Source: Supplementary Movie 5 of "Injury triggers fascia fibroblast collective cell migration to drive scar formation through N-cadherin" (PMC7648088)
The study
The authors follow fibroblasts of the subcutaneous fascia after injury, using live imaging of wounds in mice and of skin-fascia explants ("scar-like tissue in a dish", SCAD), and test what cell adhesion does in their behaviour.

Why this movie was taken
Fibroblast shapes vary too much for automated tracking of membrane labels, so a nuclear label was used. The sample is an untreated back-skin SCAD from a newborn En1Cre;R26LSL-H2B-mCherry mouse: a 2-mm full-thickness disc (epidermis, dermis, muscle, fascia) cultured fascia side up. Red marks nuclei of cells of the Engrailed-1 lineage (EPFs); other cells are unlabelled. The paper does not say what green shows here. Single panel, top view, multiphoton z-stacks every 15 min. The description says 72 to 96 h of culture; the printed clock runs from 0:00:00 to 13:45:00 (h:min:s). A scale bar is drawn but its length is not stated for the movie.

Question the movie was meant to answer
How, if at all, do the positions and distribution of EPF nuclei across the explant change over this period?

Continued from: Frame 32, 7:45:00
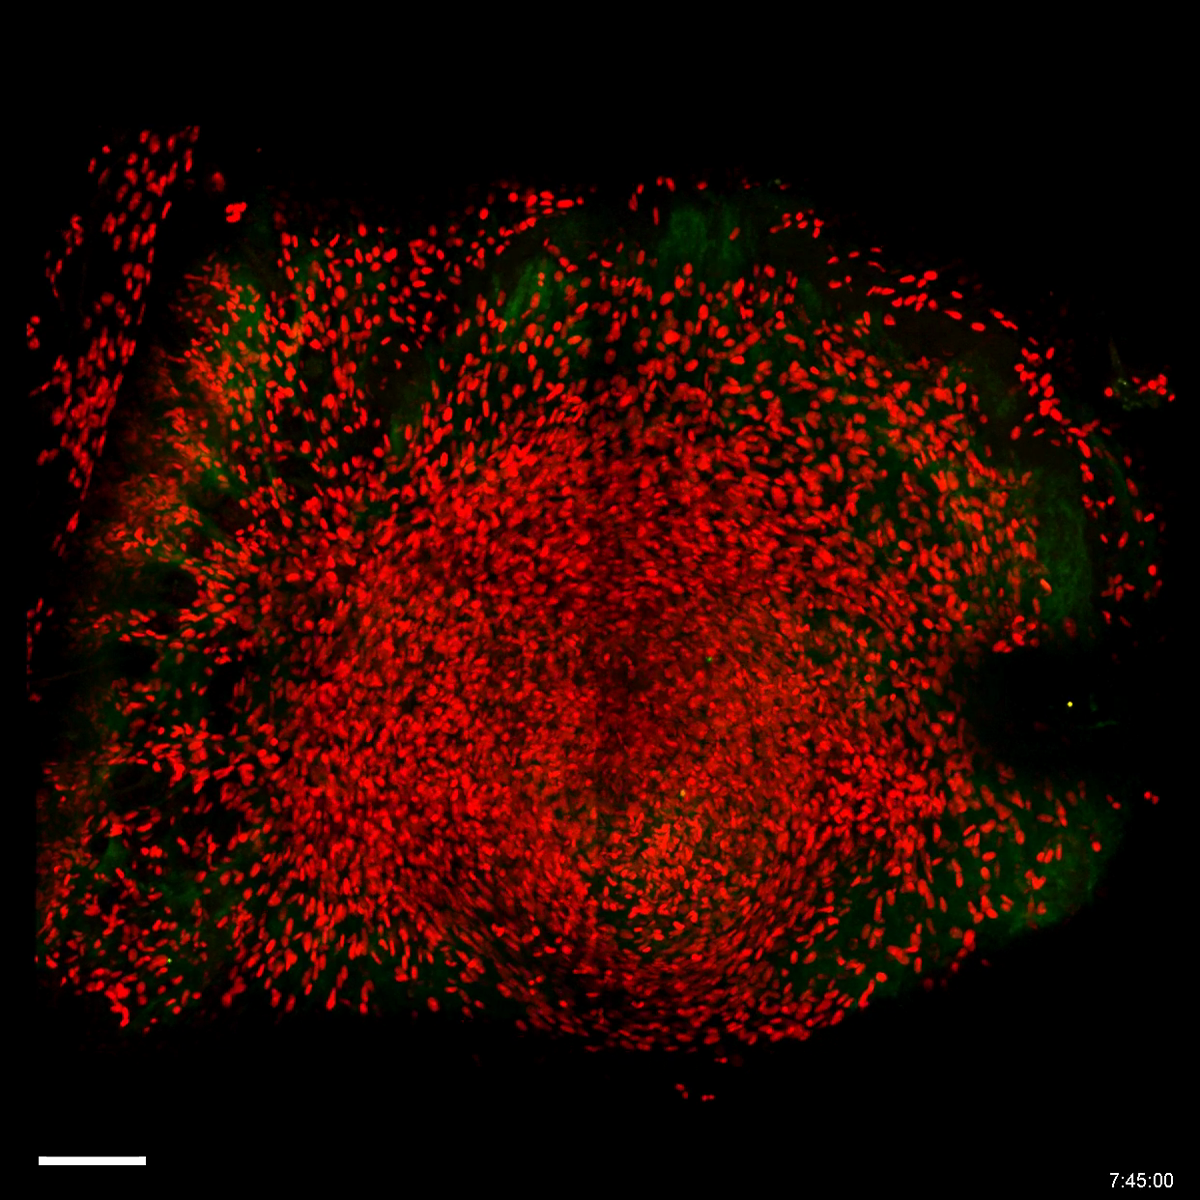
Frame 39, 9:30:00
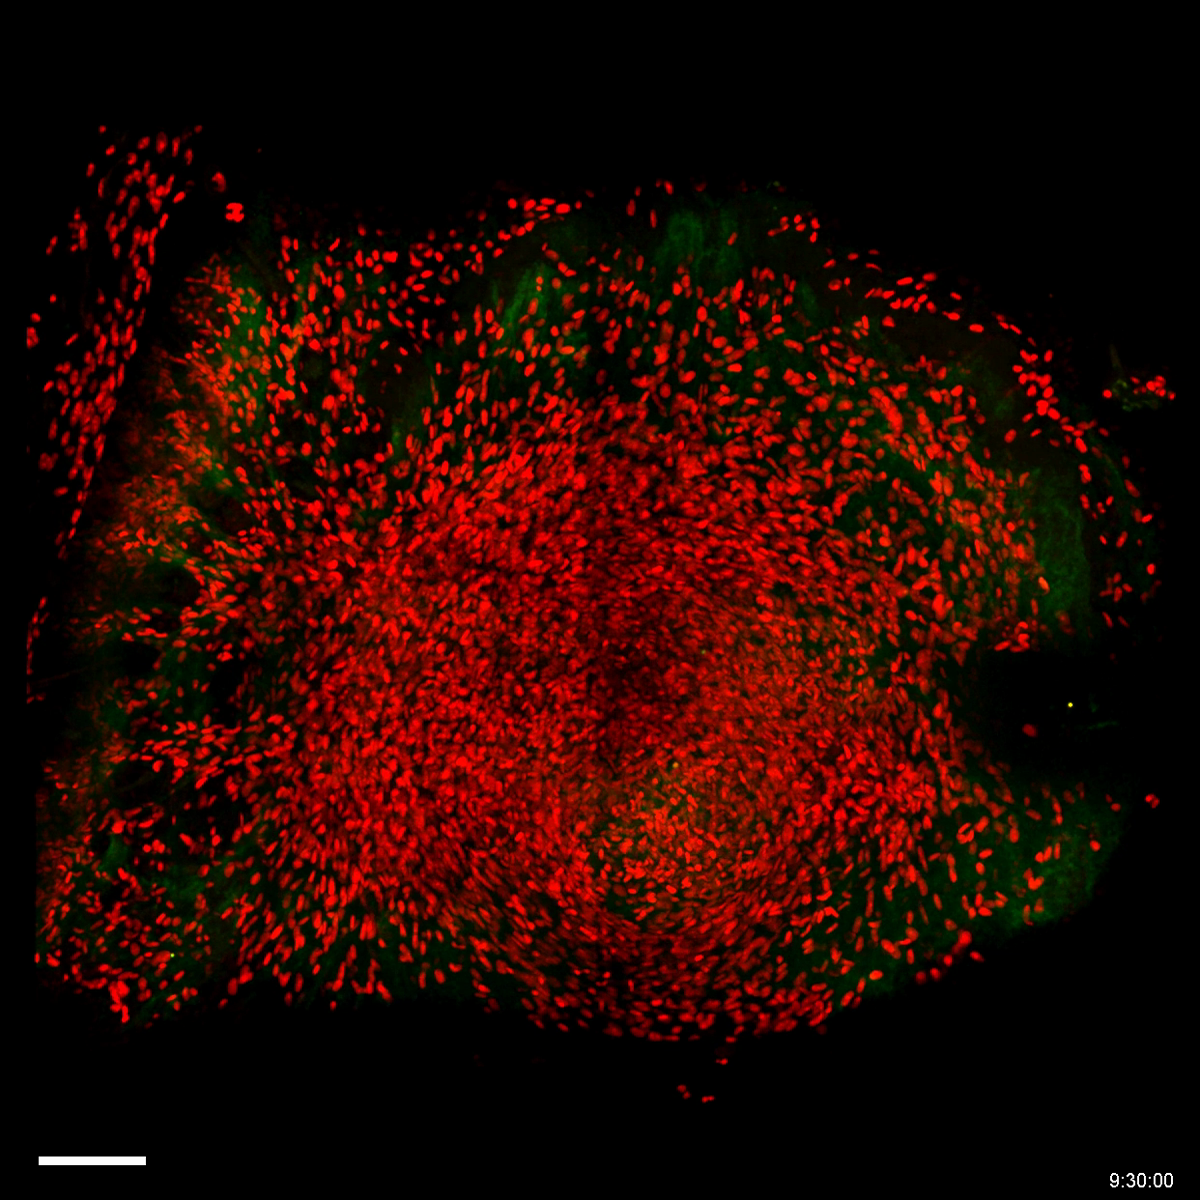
The lower core suddenly gives way and shifts, on top of the steady convergence. The pale core patch, almost still for the first six hours and then creeping, speeds up after 8:45, covers about three-quarters of a nuclear length between 9:00 and 9:15 alone, and is already slowing by 9:30. The speck at its upper edge ends about two nuclear lengths nearer the middle of the mass. The second speck, farther in, is pushed the same way by less than one, so the gap between them closes by about one and a half. Nuclei below the patch and in the bottom lobe move with it, the upper flank facing it almost stops, and the outer rim is unaffected, so this is a local event and not a jolt of the whole sample.

A brief surge that fades over about an hour looks like stored tension being released. Probably a tether beneath or below the patch yields, or the compressed layer buckles; nuclei alone cannot show which. An oblique view of what appears to be the same explant (Supplementary Movie 6) shows a rounded mound becoming distinct at this time, which favours a change of relief. Elsewhere the lower-left streams keep drawing in and the belt at the upper right thins. The curved rows of elongated nuclei persist around the core, consistent with circumferential tension or doming.

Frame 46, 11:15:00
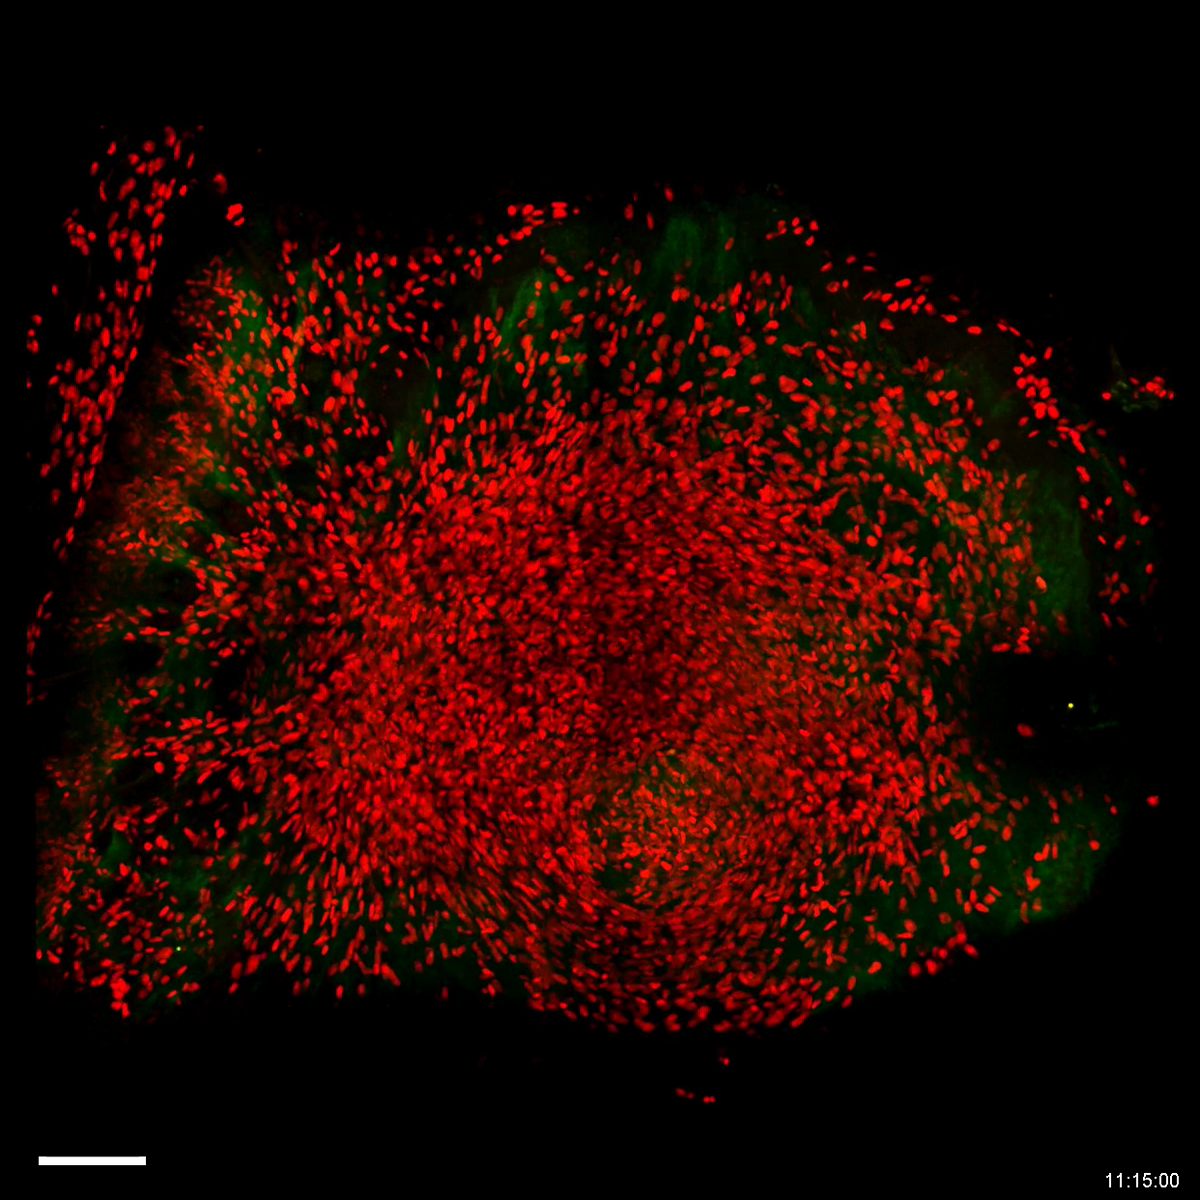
The surge in the lower core dies away, and the EPFs return to steady convergence. The pale core patch still moves about one nuclear length toward the middle of the mass over these 105 minutes, most of it in the first hour. The left flank and bottom lobe draw in by about one nuclear length, the upper flank by only half, and small groups in the left belt trail after the mass. At the upper right, the inner cells withdraw by nearly one nuclear length while a band nearer the rim stays almost in place, so the sparse pocket between them opens further. The outer strip, rim patches and lower-left corner cluster barely move, so tethering probably differs between regions.

Compaction is now concentrated in the middle of the mass, and its outer ring packs little more. A thin cell-poor crescent along the patch's lower-left side becomes clearer, with elongated nuclei still curving around it. The patch is probably a mound or a distinct depth whose edge is emerging from the surrounding sheet, which would also explain why it could shift as a block.

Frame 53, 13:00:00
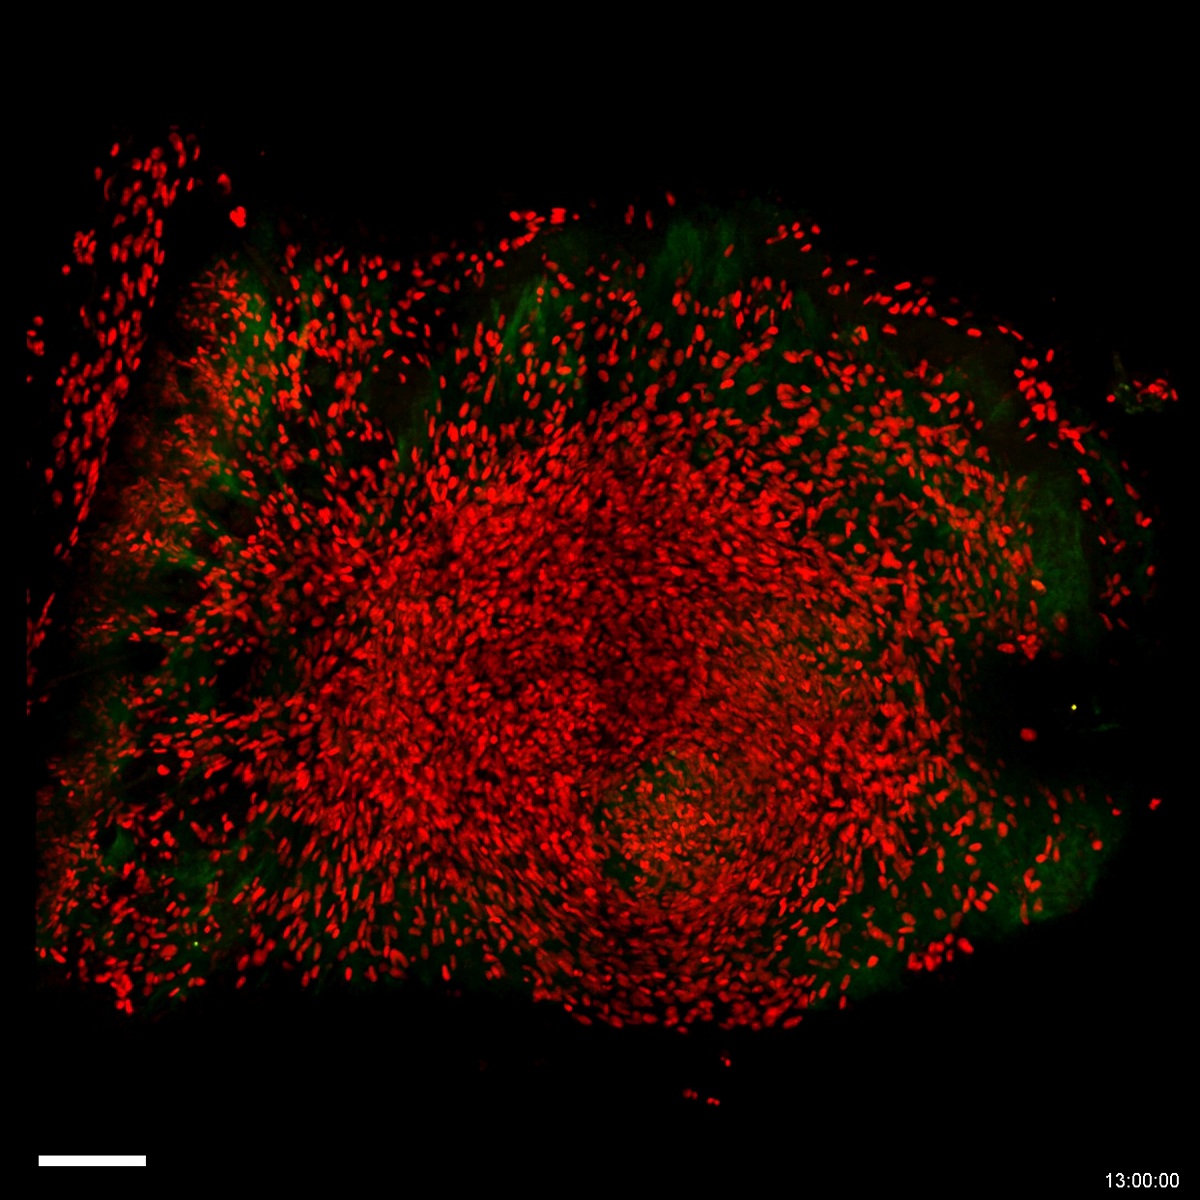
The EPFs are still gathering into the central mass, with no sign of recoil or dispersal after 13 hours. The whole sample drifts slightly between about 11:30 and 12:15, as fixed debris in the notch shows; this exaggerates the inward movement on the left and hides some of it below. Allowing for that, the left flank and bottom lobe still move in by roughly two-thirds of a nuclear length over 105 minutes, the upper flank by half, and the lower-left streams by more than one. A speck among the sparse lower-left cells moves inward by a little over one nuclear length, while the corner cluster beside it moves about half of that. If the speck is riding on tissue, pull now reaches close to that anchored edge.

The bottom lobe's outer edge hardly advances, though its left shoulder rounds inward. The crescent beside the pale patch stays open, and a second narrow gap shows along the patch's upper-left side, while curved rows of elongated nuclei run around it. The patch therefore stands out more clearly from the sheet, as a mound or depth step would. Sustained, order-preserving convergence fits a mechanically coupled population, but nuclei alone cannot tell adhesion between EPFs from shared matrix.

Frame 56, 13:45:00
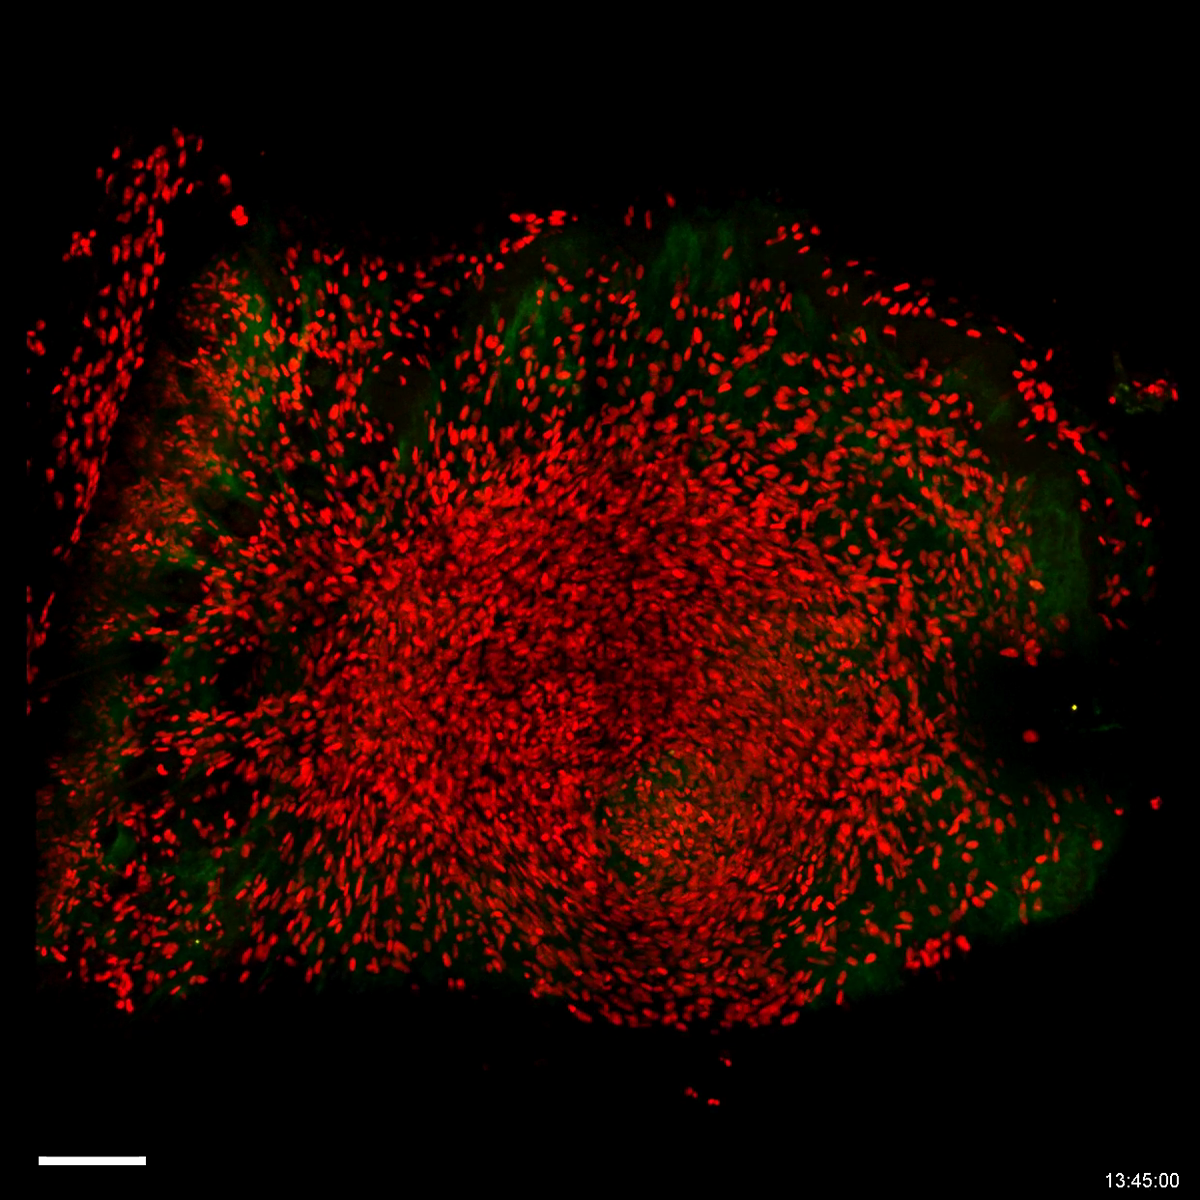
The EPFs are still drawing together, but over these 45 minutes the change is slight: the left flank and lower-left streams creep inward by no more than about half a nuclear length, while the outer strip, right rim and lower-left corner stay almost in place. Nuclei keep their neighbours and alignment, and nothing springs back. The central mass packs at about the same rate as in the previous interval, well below its rate in the first hour, so convergence has slowed but not stopped.

The gaps beside the pale patch stay open and the patch is hardly altered, so it is now stable relative to the sheet around it.

Across the movie, EPF nuclei become more concentrated centrally by mostly gradual, order-preserving movement from several sides, interrupted by one brief surge of the lower core near 9:00:00, and leave sparser belts behind. That argues against random scattering and favours a mechanically coupled population, probably pulling on shared matrix, on each other, or both. Separating these would require disrupting adhesion and imaging matrix and cell contacts.

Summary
Fascia fibroblasts can draw loose connective tissue inward after injury, and here the EPFs of a cut explant gather as a cohesive population. At 0:00:00 they form a broad crowded sheet. Within the first hour its left, lower-left and upper flanks already retreat together, and by 2:30:00 sparse belts open behind them. The bottom lobe joins fully by 7:45:00. Near 9:00:00 the lower core, until then almost still, surges about two nuclear lengths toward the middle and settles again. By 11:15:00 the core is compact, with curved rows of nuclei around a paler mound, and at 13:45:00 it remains gathered without recoil. Nuclei of the left flank travel about one and a half scale bars, those of the lower-left streams nearly two, and those of the upper flank and lower edge about one. The central population shrinks to less than half its starting area in projection, while the explant as a whole loses about a sixth.

The upper rim, lower-left edge and upper second-signal patches also move inward, generally less than the crowded flanks, so the surroundings are pulled along but not freely. Packing begins in the outer ring of the mass and later shifts to its middle. The pace is highest in the first hour, then falls slowly. Local order is mostly kept, which fits mechanical coupling through cell contacts, matrix or both.

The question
EPF nuclei do change position: from a broad sheet they converge from several sides into a smaller, denser central mass, leaving sparse belts at its left, upper and upper-right edges. The movement is collective and uneven, with little change in the outer upper-left strip. The movie answers the question of distribution clearly: compare 0:00:00 with 2:30:00 and 7:45:00 for the inward shift, and 11:15:00 with 13:45:00 for the compacted state. It answers the mechanism only partly. Nuclei cannot distinguish crawling from carriage by contracting tissue, or show adhesion. The explant is domed, as an oblique view of what appears to be the same sample shows (Supplementary Movie 6), so projection may exaggerate the density. In the study's Exherin-treated explant (Supplementary Movie 11), the tracked tissue shrinks by only about 5% over a similar time, which points to adhesion, though that is one sample of each. A review reports that this N-cadherin inhibitor makes fascia EPFs disperse instead of swarming [PMC10461395]. I followed regions and landmarks, not every nucleus through the whole movie.

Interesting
1. The lower core surges near 9:00:00, peaking within about half an hour and fading over the next hour, while the rim stays still. A tether may have yielded, or the compressed layer buckled into the mound that then stands out. Sure of the surge, unsure of the cause. Image faster in three dimensions with collagen labelled, and cut suspected tethers by laser beforehand to see whether the surge comes early.

2. Compaction starts in the outer ring and moves to the middle by about 6:00:00 to 7:45:00, while the overall rate falls. Edge cells may pull first and jam, passing load inward; crowding or stiffness may slow the rest. Fairly confident of the sequence. Compare tension by laser cuts in ring and core, early and late.

3. Lower-left nuclei point toward the mass, whereas nuclei around the pale patch curve along its border, clearest at 11:15:00 and 13:45:00. This could reflect radial pulling lines meeting a ring under tension, or the slope of a mound. Confident of the pattern, unsure of its cause. Inspect the z-stacks, image collagen and actomyosin, and cut radially and circumferentially.

4. The nearly cell-free notch on the right stays largely unfilled while EPFs gather elsewhere. Cohesion or tension may outweigh spreading into open space, or the notch may lack a surface to migrate on. Tentative, because tissue there could lie outside the imaged depth. Supply matrix in the notch, with and without blocking cell-cell adhesion.

